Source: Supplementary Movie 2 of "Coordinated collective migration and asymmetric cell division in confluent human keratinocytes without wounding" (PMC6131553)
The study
The authors grow HaCaT cells, a human epidermal keratinocyte line, as confluent two-dimensional sheets with no artificial wound. They remove serum to bring the cells into a resting state, give serum back, and use live imaging to study cell movement and division.

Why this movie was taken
It compares serum-restimulated cells with two controls. All cells stably express mCherry-Histone H2B, which labels chromatin, so the grey-white spots are mainly nuclei; cell outlines are not labelled. Three panels, filmed simultaneously in a multiwell plate: left, "Untreated", asynchronous cells that have just reached confluence; middle, "Starved", cells without serum for 2 days; right, "Serum stimulated", cells without serum for 2 days and then given serum. Filming started about 1 h after serum was added. The printed clock runs from 0 to 1312 min over 42 frames, about 32 min per frame. No scale bar is shown.

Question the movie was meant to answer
How do the cells in each sheet move over time, in speed, direction and relation to their neighbours, and does this differ between the three conditions?

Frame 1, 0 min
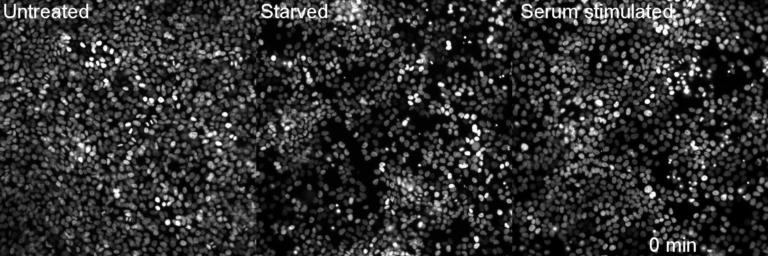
HaCaT keratinocytes form a sheet in which each cell grips the substrate through integrins and its neighbours through cadherin junctions and desmosomes. In other epithelia, those junctions transmit pulling forces, so neighbours can align their crawling and move as a group, while crowding tends to jam them in place. Serum carries growth factors and lipids that drive both motility and cell-cycle entry; two days without it should push most cells toward quiescence. The experiment asks whether returning serum merely restarts individual cells or makes the whole sheet move in a coordinated way, without a wound edge to guide it.

At the start, the untreated sheet is the most crowded, its H2B-labelled nuclei packed almost evenly. Both deprived sheets are sparser and patchy, probably because proliferation slowed and some cells were lost: small, intensely bright chromatin specks look like condensed, dying nuclei. The dark patches may be bare substrate or thinly spread cytoplasm, since cell outlines are unlabelled. About an hour after serum, the stimulated sheet still resembles the starved one. Most of its nuclei are oval and interphase, although one pair of parallel chromatin bars looks like anaphase, so arrest was probably incomplete. Movement cannot be judged yet.

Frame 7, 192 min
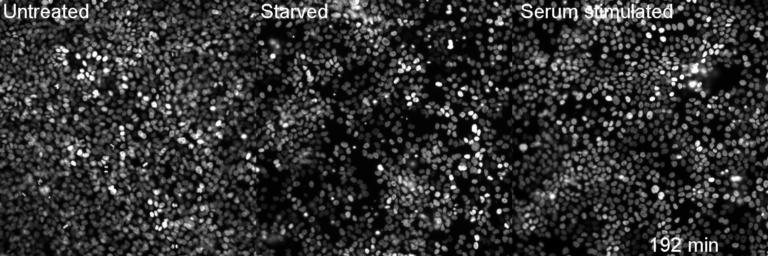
Serum has begun to mobilise the restimulated keratinocytes, which are spreading into thinly populated parts of their sheet. Their H2B-labelled nuclei move into several dark patches within the first hour or two and become more evenly spaced, while the starved sheet keeps nearly the same gaps and clusters. Division could hardly supply so many nuclei this quickly, so the likely cause is renewed lamellipodial crawling and flattening, probably driven by growth-factor signalling through Rac and PI3K; some dim nuclei may simply have come into focus.

The movement is still local. Nuclei cover about a quarter of a nuclear diameter or less per half hour, several times more than in the starved sheet, but in mixed directions, so there is no sheet-wide stream yet. Many condensed chromatin specks vanish from the sparse areas, and others gather into a hazy clump beside the shrinking upper gap, perhaps dead cells being swept together or lifted off.

The untreated cells are the most mobile of the three. Although crowded, they drift largely together, about two nuclear diameters since the start, carrying their bright clusters with them. Neighbourhoods move by different amounts and in gently curving directions, so this is real cell movement and not a shift of the well. Their pace is already falling, from about 0.4 to 0.3 diameters per half hour, perhaps as a growing sheet that has just become confluent begins to jam.

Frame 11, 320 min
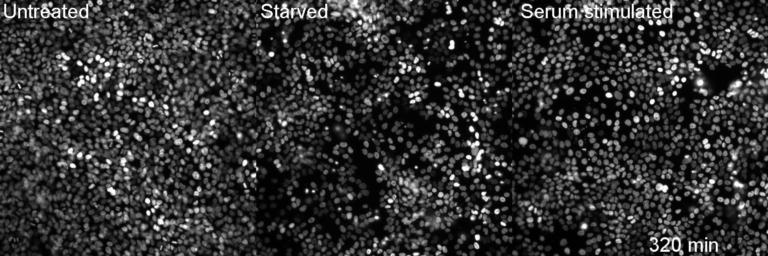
The restimulated keratinocytes are beginning to carry one another along. In the middle of their sheet, neighbouring H2B-labelled nuclei shift sideways together, by up to about two nuclear diameters in about two hours, largely keeping their spacing. Cells in the thinner upper region head another way, those near the upper gap barely move, and one bright pair pivots around itself, so this is a slow, patchy drift, not yet a sheet-wide flow. Shared direction within a patch suggests that junctions are beginning to couple crawling cells, though crawling into the same free space could look alike.

The cells are redistributing as well as filling space: some thin areas gain nuclei while new dark gaps open elsewhere. The upper gap was not simply shrinking, as I suggested earlier. It now has a sharp edge, with bright clumps on both sides, probably because cells or loosely attached debris pulled back under tension.

The two serum-fed sheets have now exchanged places. The restimulated cells speed up while the untreated cells keep slowing, advancing less than one diameter over the same two hours. The starved sheet largely keeps its gaps.

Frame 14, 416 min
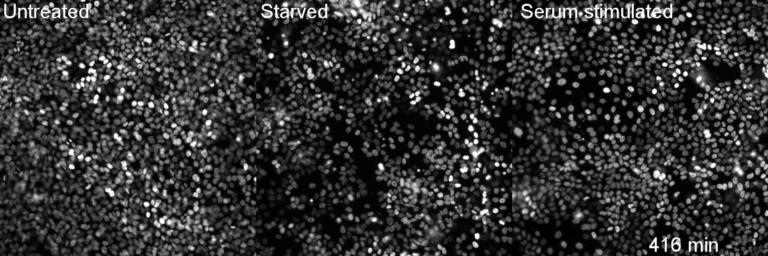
The restimulated keratinocytes now move together over much of their sheet. Scattered bright H2B-labelled nuclei in its middle and lower parts all travel toward the upper-gap side, by about two to three nuclear diameters in 96 min, speeding up step by step while their headings converge. Even the pair that had been pivoting, and the cells that had been sliding sideways, are carried along. The clump beside the upper gap advances less, and landmarks in the control wells shift far less, so image drift is an unlikely cause. Cells probably align their crawling by pulling on neighbours through cadherin junctions, although the nuclei cannot show those forces.

Because speeds differ, the sheet is also redistributing: cells advance into the upper gap from below, while a gap widens behind the lower cluster. The clump on one side of the upper gap has gone, leaving intact nuclei along the border, which favours loose debris over the retracting cells I suggested.

The starved cells hold their gaps and clusters, and the untreated cells have slowed so much that they now mostly jostle in place.

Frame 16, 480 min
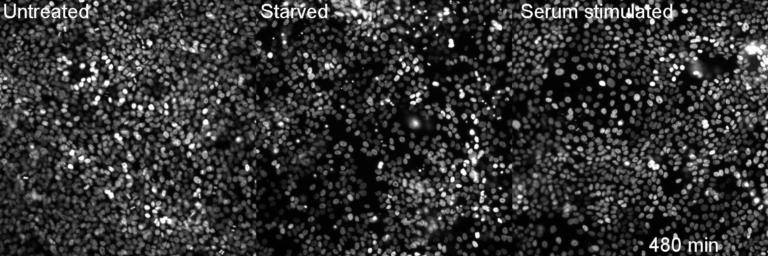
The restimulated keratinocytes are now streaming as a wide, coherent group. Widely separated H2B-labelled nuclei travel the same way, nearly two nuclear diameters in 64 min, with a slight sideways turn, and neighbours keep their spacing. Nuclei bordering the upper gap, including the row on its far side, are carried along too. The cells are therefore not simply crawling into that space, which favours coupling between neighbours, probably through cadherin junctions and aligned front-rear polarity.

Cells behind the gap advance faster than many around it, so the small dark patch beside its hazy clump narrows. Cells on the opposite side of the well take a somewhat different heading.

A very bright mass beside the gap moves against the stream, so it is probably loose dead cells.

The starved sheet stays put, apart from an out-of-focus body that is probably a detached cell. Untreated cells also make little net movement by now, but brief, bright chromatin bars suggest some are dividing, so proliferation does not itself produce a stream.

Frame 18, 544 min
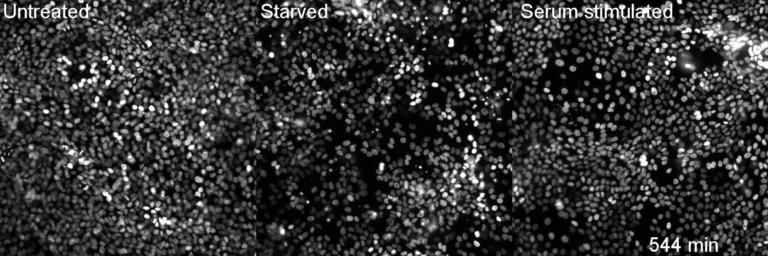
The restimulated keratinocytes keep streaming as a persistent group. H2B-labelled nuclei in the middle of the sheet travel about two nuclear diameters in 64 min, quickening slightly and without breaking up. Direction bends gradually across the sheet, and nuclei around the large sparse region move too. Neighbours probably keep one another aligned through junctional pulling and sustained front-rear polarity.

The upper gap, its hazy clump and the bordering cells shift together, so the sheet carries the gap along rather than crawling into it to fill it. Lower gaps widen, suggesting that cells there separate or are stretched faster than others replace them.

The very bright mass is now joined by densely packed, clearly outlined nuclei that ride with the stream, probably a piled-up group of attached cells. The mass itself slides sideways about twice as far as the nuclei around it, as loose cells lying on the sheet might.

Starved and untreated landmarks barely move. Only the out-of-focus body drifts far across the starved sheet, as a detached cell would.

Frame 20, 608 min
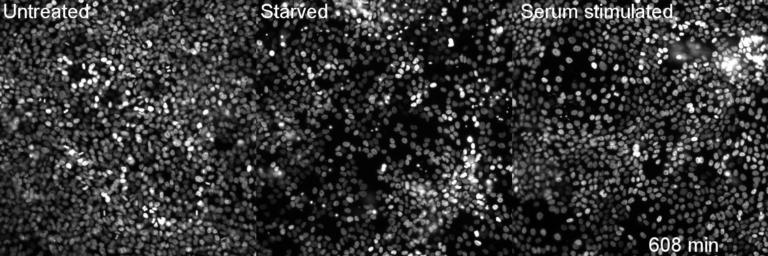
The restimulated keratinocytes keep streaming with little loss of order and at a higher pace: widely separated H2B-labelled nuclei travel a little over two nuclear diameters in 64 min. The bright pair, the small cluster bordering the upper gap and nuclei well behind it follow similar diagonal paths and largely keep their spacing. Nuclei in the large sparse region shift too, so coherence extends beyond the crowded areas, probably because flattened cells there remain joined through thin, unlabelled cytoplasm.

The upper gap is not healing: blurred chromatin spreads over it, whereas sharply focused nuclei stay mostly at its border, so unattached cells or debris probably lie above the sheet. The very bright mass holds two populations: outlined, piled-up nuclei ride with the stream, while a blurred part appears several nuclear diameters back against it, probably loose cells sliding or dropping onto the sheet.

Starved and untreated clusters remain in place, so the sustained stream still appears only after serum return.

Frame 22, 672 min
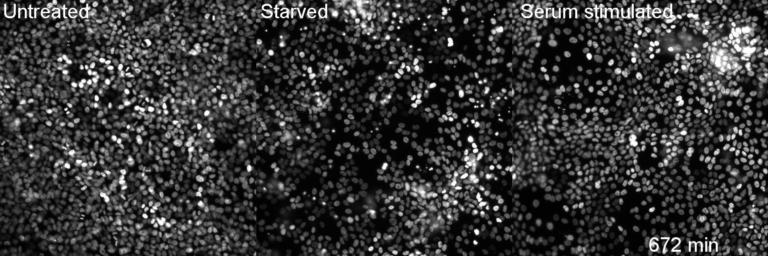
The restimulated keratinocytes keep streaming steadily, so the aligned polarity is lasting well beyond a brief burst of crawling. Scattered H2B-labelled nuclei advance about two nuclear diameters in 64 min without an obvious pause. Their direction bends smoothly across the sheet: nuclei between the upper gap and the bright mass take a more sideways path, while a bright pair farther behind the gap moves more directly toward the gap's side of the well. Each cell probably follows its immediate neighbours through junctional pulling, which allows gradual turning over a distance. Some nuclei in the sparse areas travel less, so coupling or traction may be weaker there.

The hazy material and the nuclei bordering the upper gap shift almost equally, so the haze is probably tethered to the sheet rather than free-floating. The bright mass's blurred part now resolves into crowded nuclei travelling with the stream, so cells that had been loose above the sheet have probably settled onto it and are being carried along.

Starved and untreated clusters stay essentially in place.

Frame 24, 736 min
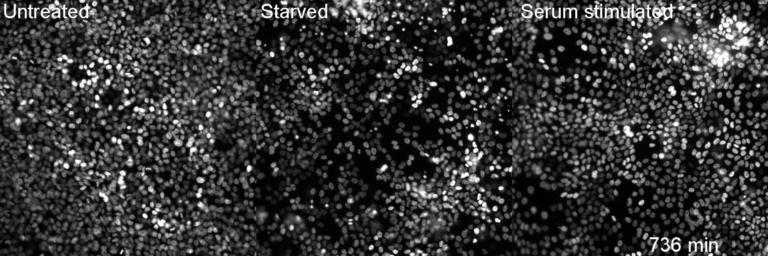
The restimulated keratinocytes keep streaming at an almost unchanged pace. A bright H2B-labelled pair advances nearly two nuclear diameters in 64 min, in two equal steps, so polarity shows no sign of decaying. The cells beside the lower gap, the group bordering the upper gap and its tethered haze follow similar diagonal paths.

In the large sparse region, a small row of nuclei travels almost as far but with less sideways motion. This weakens my suggestion that traction or coupling is poor there; direction varies more than speed. The crowded bright mass changes shape and its brightest part partly lags, probably because piled-up cells share less substrate contact.

About 13 h after serum, few nuclei show condensed mitotic chromatin, so division pressure is unlikely to drive the stream; crawling is the better explanation.

Starved and untreated landmarks stay fixed. Several blurred bodies drift across the starved sheet over stationary nuclei, as detached cells would.

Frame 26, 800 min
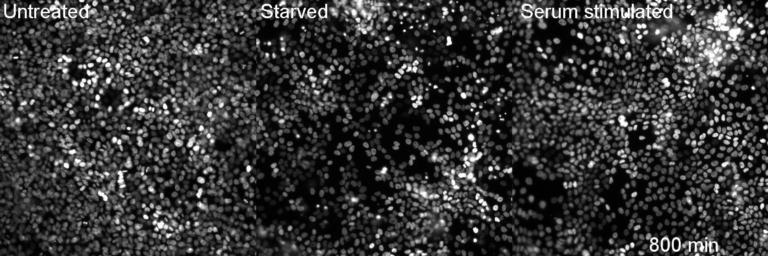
The restimulated keratinocytes keep streaming, now about 14 h after serum, with individual crawling superimposed on the shared motion. The bright H2B-labelled pair, the small cluster bordering the upper gap and its tethered haze advance about two nuclear diameters in 64 min, in two similar steps. Cells in the sparser region behind the bright mass cover as much or more ground, but more sideways, so the two populations slowly converge. Sustained polarity with junctional pulling would explain this gradual turning.

The small central gap travels with its border, while a lone nucleus within it shifts from one side toward the middle. That cell probably crawls over the substrate while keeping the stream's general heading.

The bright mass loosens into more distinct nuclei, perhaps as piled-up cells flatten and regain substrate contact, although focus could contribute. A condensed speck beside it does not follow the stream's path, as loose chromatin debris might behave.

Starved and untreated clusters remain essentially in place.

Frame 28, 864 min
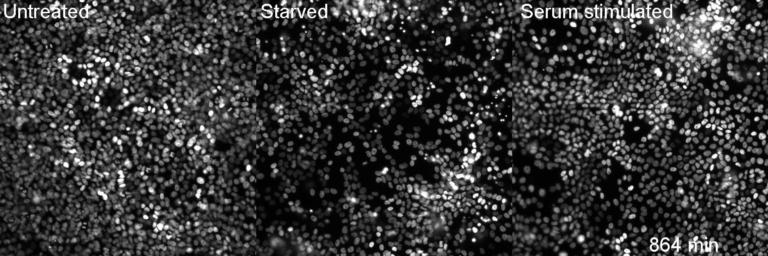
The restimulated keratinocytes sustain their stream about 15 h after serum, and polarity has become more uniform across the middle of the sheet. The bright H2B-labelled pair advances about two nuclear diameters in 64 min, in two similar steps. Cells in the sparser region behind the bright mass cover slightly less ground but now follow nearly the same diagonal, so the convergence I described has largely given way to parallel movement. Cells beside the lower gaps also move about two diameters, with less sideways motion, so a gentle bend persists.

The central gap and the cluster at its border move together. The lone nucleus inside keeps pace overall, which weakens my suggestion of independent crawling; thin, unlabelled cytoplasm probably links it to its neighbours.

The bright mass blurs and its brightest core shifts more sideways than the attached nuclei around it, as cells or debris piled above the sheet might.

Starved and untreated landmarks stay in place, so elapsed time in culture alone does not trigger streaming.

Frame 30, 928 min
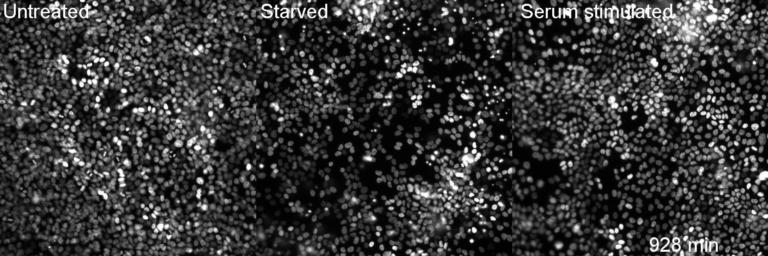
The restimulated keratinocytes keep streaming about 16 h after serum, but neighbouring groups no longer advance equally. The row of H2B-labelled nuclei on the sparser side travels about two nuclear diameters in 64 min, in two similar steps, while the bright cluster bordering the central gap covers about one and a half and slows in the second half. Motion also becomes less sideways in several places, including the lone nucleus in the gap. Cells behind the gap therefore gain slightly on those ahead, and it may be starting to narrow. Junctional coupling probably sets the shared heading while letting neighbours slip past one another, so cells rearrange without breaking the stream.

The bright mass's hazy core moves faster and more sideways than attached nuclei beside it, which supports cells or debris piled above the sheet.

No wave of condensed mitotic chromatin is apparent. Starved and untreated landmarks again barely move, so steady migration remains specific to serum return.

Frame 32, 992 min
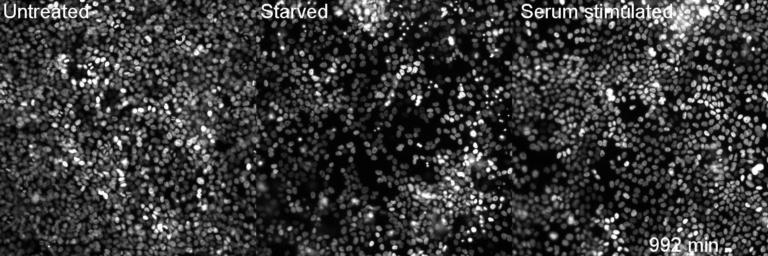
The restimulated keratinocytes keep streaming about 17.5 h after serum, and their shared heading stays straighter, with less sideways motion than a few hours ago. The H2B-labelled row on the sparser side still leads, travelling a little over two nuclear diameters in 64 min. Most cells around the central gap cover nearly two, and the bright pair on its flank about one and a half. Neighbours therefore shear gently past one another while keeping a common direction, as remodelled cadherin junctions would allow.

The cells ahead of and behind the gap advance almost equally, and the lone nucleus inside keeps pace, so my suggestion that the gap was starting to narrow is not supported: the sheet still carries it along. The pair's lag may reflect locally stronger adhesion or crowding, which nuclei alone cannot show.

No burst of condensed mitotic chromatin accompanies the movement. Starved and untreated clusters stay in place; in the untreated sheet, a bright C-shaped chromatin figure could be a mitotic or a dying cell.

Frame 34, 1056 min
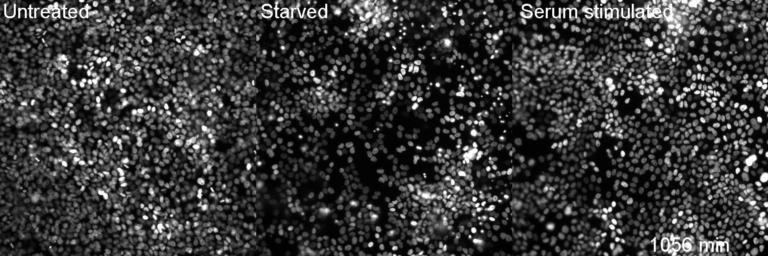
The restimulated keratinocytes keep streaming about 18.5 h after serum, now with closely matched pace and heading across much of the sheet. The H2B-labelled row on the sparser side still leads by a small margin, travelling about two nuclear diameters in 64 min, while cells bordering the central gap cover about one and a half to two and ease off slightly in the second half. The bright pair that lagged on the gap's flank now nearly keeps up, so its delay was temporary; this weakens my suggestion of locally stronger adhesion or crowding. Cells on both sides of the gap advance together, so the sheet still carries it instead of closing it.

Compact clusters keep their internal arrangement as they move, as expected if junctions hold neighbours together while each cell crawls. A large, intensely bright, two-lobed chromatin body rides along unchanged, perhaps aggregated or dead cells stuck to the sheet, or an unusually large binucleate cell; its persistence argues against an anaphase.

Starved and untreated clusters barely move. The untreated C-shaped figure resolves into two compact bright bodies lying side by side, as a dividing cell might, although they do not clearly separate, so death is not excluded.

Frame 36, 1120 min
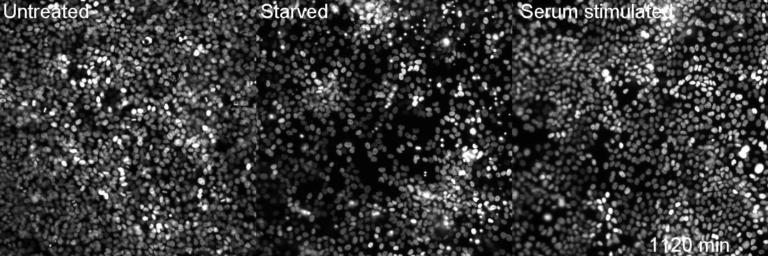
The restimulated keratinocytes keep streaming about 19.5 h after serum, but the whole sheet is easing off. Most H2B-labelled nuclei now travel about one and three-quarter nuclear diameters in 64 min, down from a little over two some hours ago, and the cluster bordering the central gap takes a shorter second step. Cells farther back in the stream, and the two-lobed chromatin body riding with them, hold a nearly constant pace of about two diameters and close up slightly on those ahead. The central gap looks somewhat smaller, with nuclei along its edges, so it may now be filling. The leading cells may be meeting more crowded neighbours, because a slowdown looks like the start of jamming. Heading stays shared, so polarity has not been lost.

Starved and untreated clusters stay put. In the untreated sheet, one bright crescent-shaped nucleus keeps curving around a dark round space, as it has for several hours. Such persistence rules out a normal mitosis and is long for a dying nucleus; it suits a nucleus pressed aside by a vacuole or by an engulfed neighbour, which an unlabelled cytoplasm cannot show.

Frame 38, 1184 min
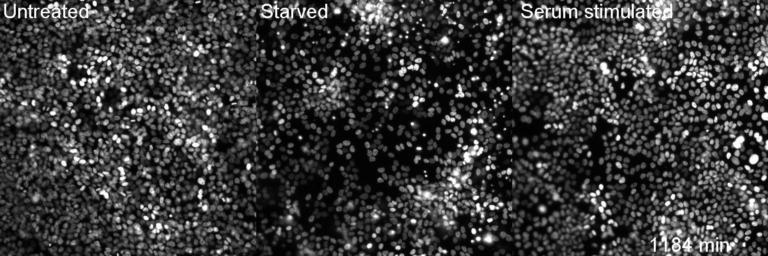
The restimulated keratinocytes keep streaming about 20.5 h after serum, with cells behind gaining slightly on those ahead. H2B-labelled nuclei farther back, and the two-lobed chromatin body riding with them, travel about two nuclear diameters in 64 min in two nearly equal steps. The compact bright cluster covers about one and three-quarters, and the bright pair flanking the central gap about one and a quarter. The cluster therefore tightens along the direction of travel while keeping its internal order. Cells ahead probably resist those pressing from behind; the sheet goes on easing slightly, but the slowdown I likened to early jamming has not stopped the stream. The gap still looks small and moves with the sheet.

Starved and untreated landmarks stay put; a blurred body that appears low in the starved sheet is probably a detached cell. The untreated crescent opens within half an hour: its dark round space collapses, while the bright nucleus stays in place and straightens. The cell was therefore not shed; probably the vacuole or engulfed material inside it emptied.

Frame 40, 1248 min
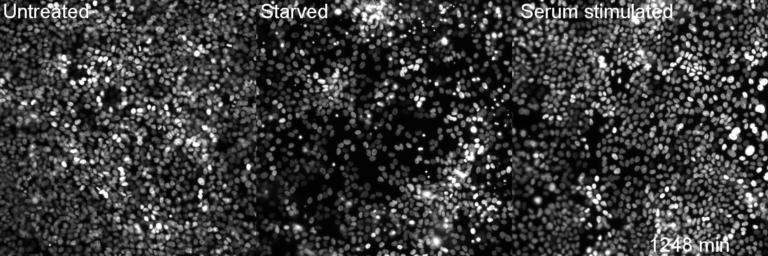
The restimulated keratinocytes keep streaming about 21.5 h after serum, with the shared heading intact but pace graded from one neighbourhood to the next. The two-lobed chromatin body and the large oval one beside it ride the sheet about one and three-quarter nuclear diameters in 64 min, in two similar steps. The compact H2B-labelled cluster covers about one and a half and keeps its internal pattern, whereas the bright nuclei bordering the central gap manage about one and a quarter. Because these slower cells lie largely beside the cluster and not ahead of it, the difference is mainly shear; my picture of cells pressing from behind may overstate compression. Junctions probably remodel enough to let neighbours slide while preserving common polarity. The gap travels with its border and does not shrink further during this hour, but it is narrower than it was a few hours ago and has nuclei inside its edge, so slow, partial filling remains possible.

Starved and untreated clusters stay put. Blurred bodies low in the starved sheet shift over stationary nuclei, as detached cells would.

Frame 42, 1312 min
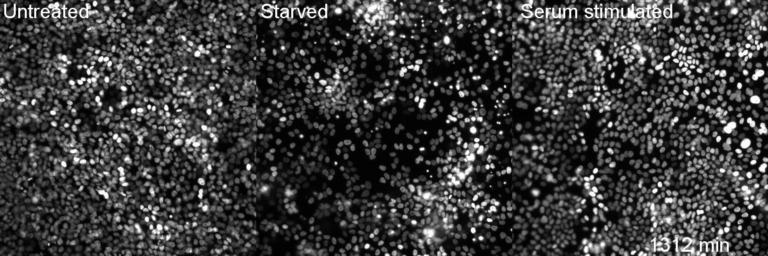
The restimulated keratinocytes are still streaming almost 23 h after serum, but more slowly: their pace has fallen by about a third from its peak, while their direction remains shared. Most H2B-labelled nuclei travel about one and a half diameters in 64 min, with a slightly shorter second step, and the compact cluster keeps its pattern. The two-lobed body, which moved faster than the gap's border last interval, now matches it at about one and a half, and the heading turns a little more sideways again. Neighbourhoods have thus evened out, and the sheet slows as a whole without losing alignment. Gradual crowding or fading of the serum signal could each explain this.

Starved and untreated landmarks hold position, apart from blurred, probably detached bodies drifting low in the starved sheet. The untreated cells are now the stillest of all. Streaming thus follows serum return after deprivation: the untreated sheet began with a shared drift of its own but came to rest, so continuous serum did not sustain it, although its greater crowding could also restrain it. A sustained polarity programme, begun within hours of serum and transmitted through junctions, probably explains this wound-free migration, but nuclei alone cannot show the forces.

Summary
HaCaT keratinocytes crawl by gripping the substrate, and junctions can let each cell steer by its neighbours. Two days without serum left a sparse, patchy sheet. After serum returned (about 1 h before clock zero), cells first rearranged locally (192 min), then drifted in patches with different headings (320 min). Headings converged by about 384-416 min, roughly 7.5-8 h after serum, and the cells streamed together to 1312 min without stopping or reversing. H2B-labelled nuclei peaked at a little over two diameters per 64 min (about 544-830 min), then eased to one and a half by the end, along a gently bending heading.

Starved nuclei only jiggled, netting about one diameter with no common direction. Untreated cells behaved differently: at first the fastest of the three, they drifted largely together by about three diameters, slowed continuously, and were almost still after about 480 min. No wave of mitotic chromatin accompanied the stream, so crawling explains it better than division pressure; in other HaCaT sheets divisions surge only 24-30 h after serum (PMC9371707). Serum probably restores motility first, then neighbours align through junctions. In such sheets, traction and intercellular tension rise within the first hour after serum, before cells move (PMC9371707). Junctions, forces and signalling are not labelled here, so this remains inference.

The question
The conditions clearly differ. Restimulated cells accelerate about six-fold, share one direction over most of the field and largely keep their neighbours while shearing gently. A small gap low in the sheet at 480 min is probably the central gap at 800, 1056 and 1312 min, carried nearly half the field's width. Starved cells stay slow and unaligned throughout. Untreated cells go from a slower shared drift to arrest, as expected when a newly confluent, dividing sheet jams, so the contrast with the restimulated sheet grows over time and is reversed in the first three hours.

The movie answers clearly for direction and persistence and for relative speed, but absolute speed and neighbour relations are only partly shown: there is no scale bar, and outlines are unlabelled. Untreated cells are also denser, so serum history and crowding are not separated, and only one field per condition is shown. The chosen heading may depend on where the field lies, since restimulated HaCaT sheets in small wells flow from the edge toward the centre (PMC9371707).

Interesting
First, cells rearrange by 192 min, but wide alignment takes until about 384 min. In a companion movie of this study a second restimulated field shows nearly the same delay and later slowing, and EGF-receptor inhibitors keep motion slow. New gene expression is a likely part of the delay, since blocking transcription prevents streaming in EGF-treated HaCaT sheets (PMC12866692). I am confident of the delay, not its cause. Brief serum pulses with velocity-correlation tracking would help.

Second, the sheet carries the central gap for hours with little change in area, narrowing it only modestly after 1056 min, so the shared heading seems to outweigh crawling into free space. I am fairly confident, although thin cytoplasm could cover the gap. A membrane label would show this; E-cadherin or α-catenin depletion would test whether junctions are needed.

Third, unusually large, bright chromatin bodies, some about twice the usual nuclear diameter, ride with the late stream (1056-1312 min). I suggested that the two-lobed one might be dead or aggregated cells, but several look smooth and rounded and keep pace with attached cells, so polyploid or binucleate cells are possible. My confidence is low. DNA-content measurement, a membrane label and a viability dye would distinguish these.

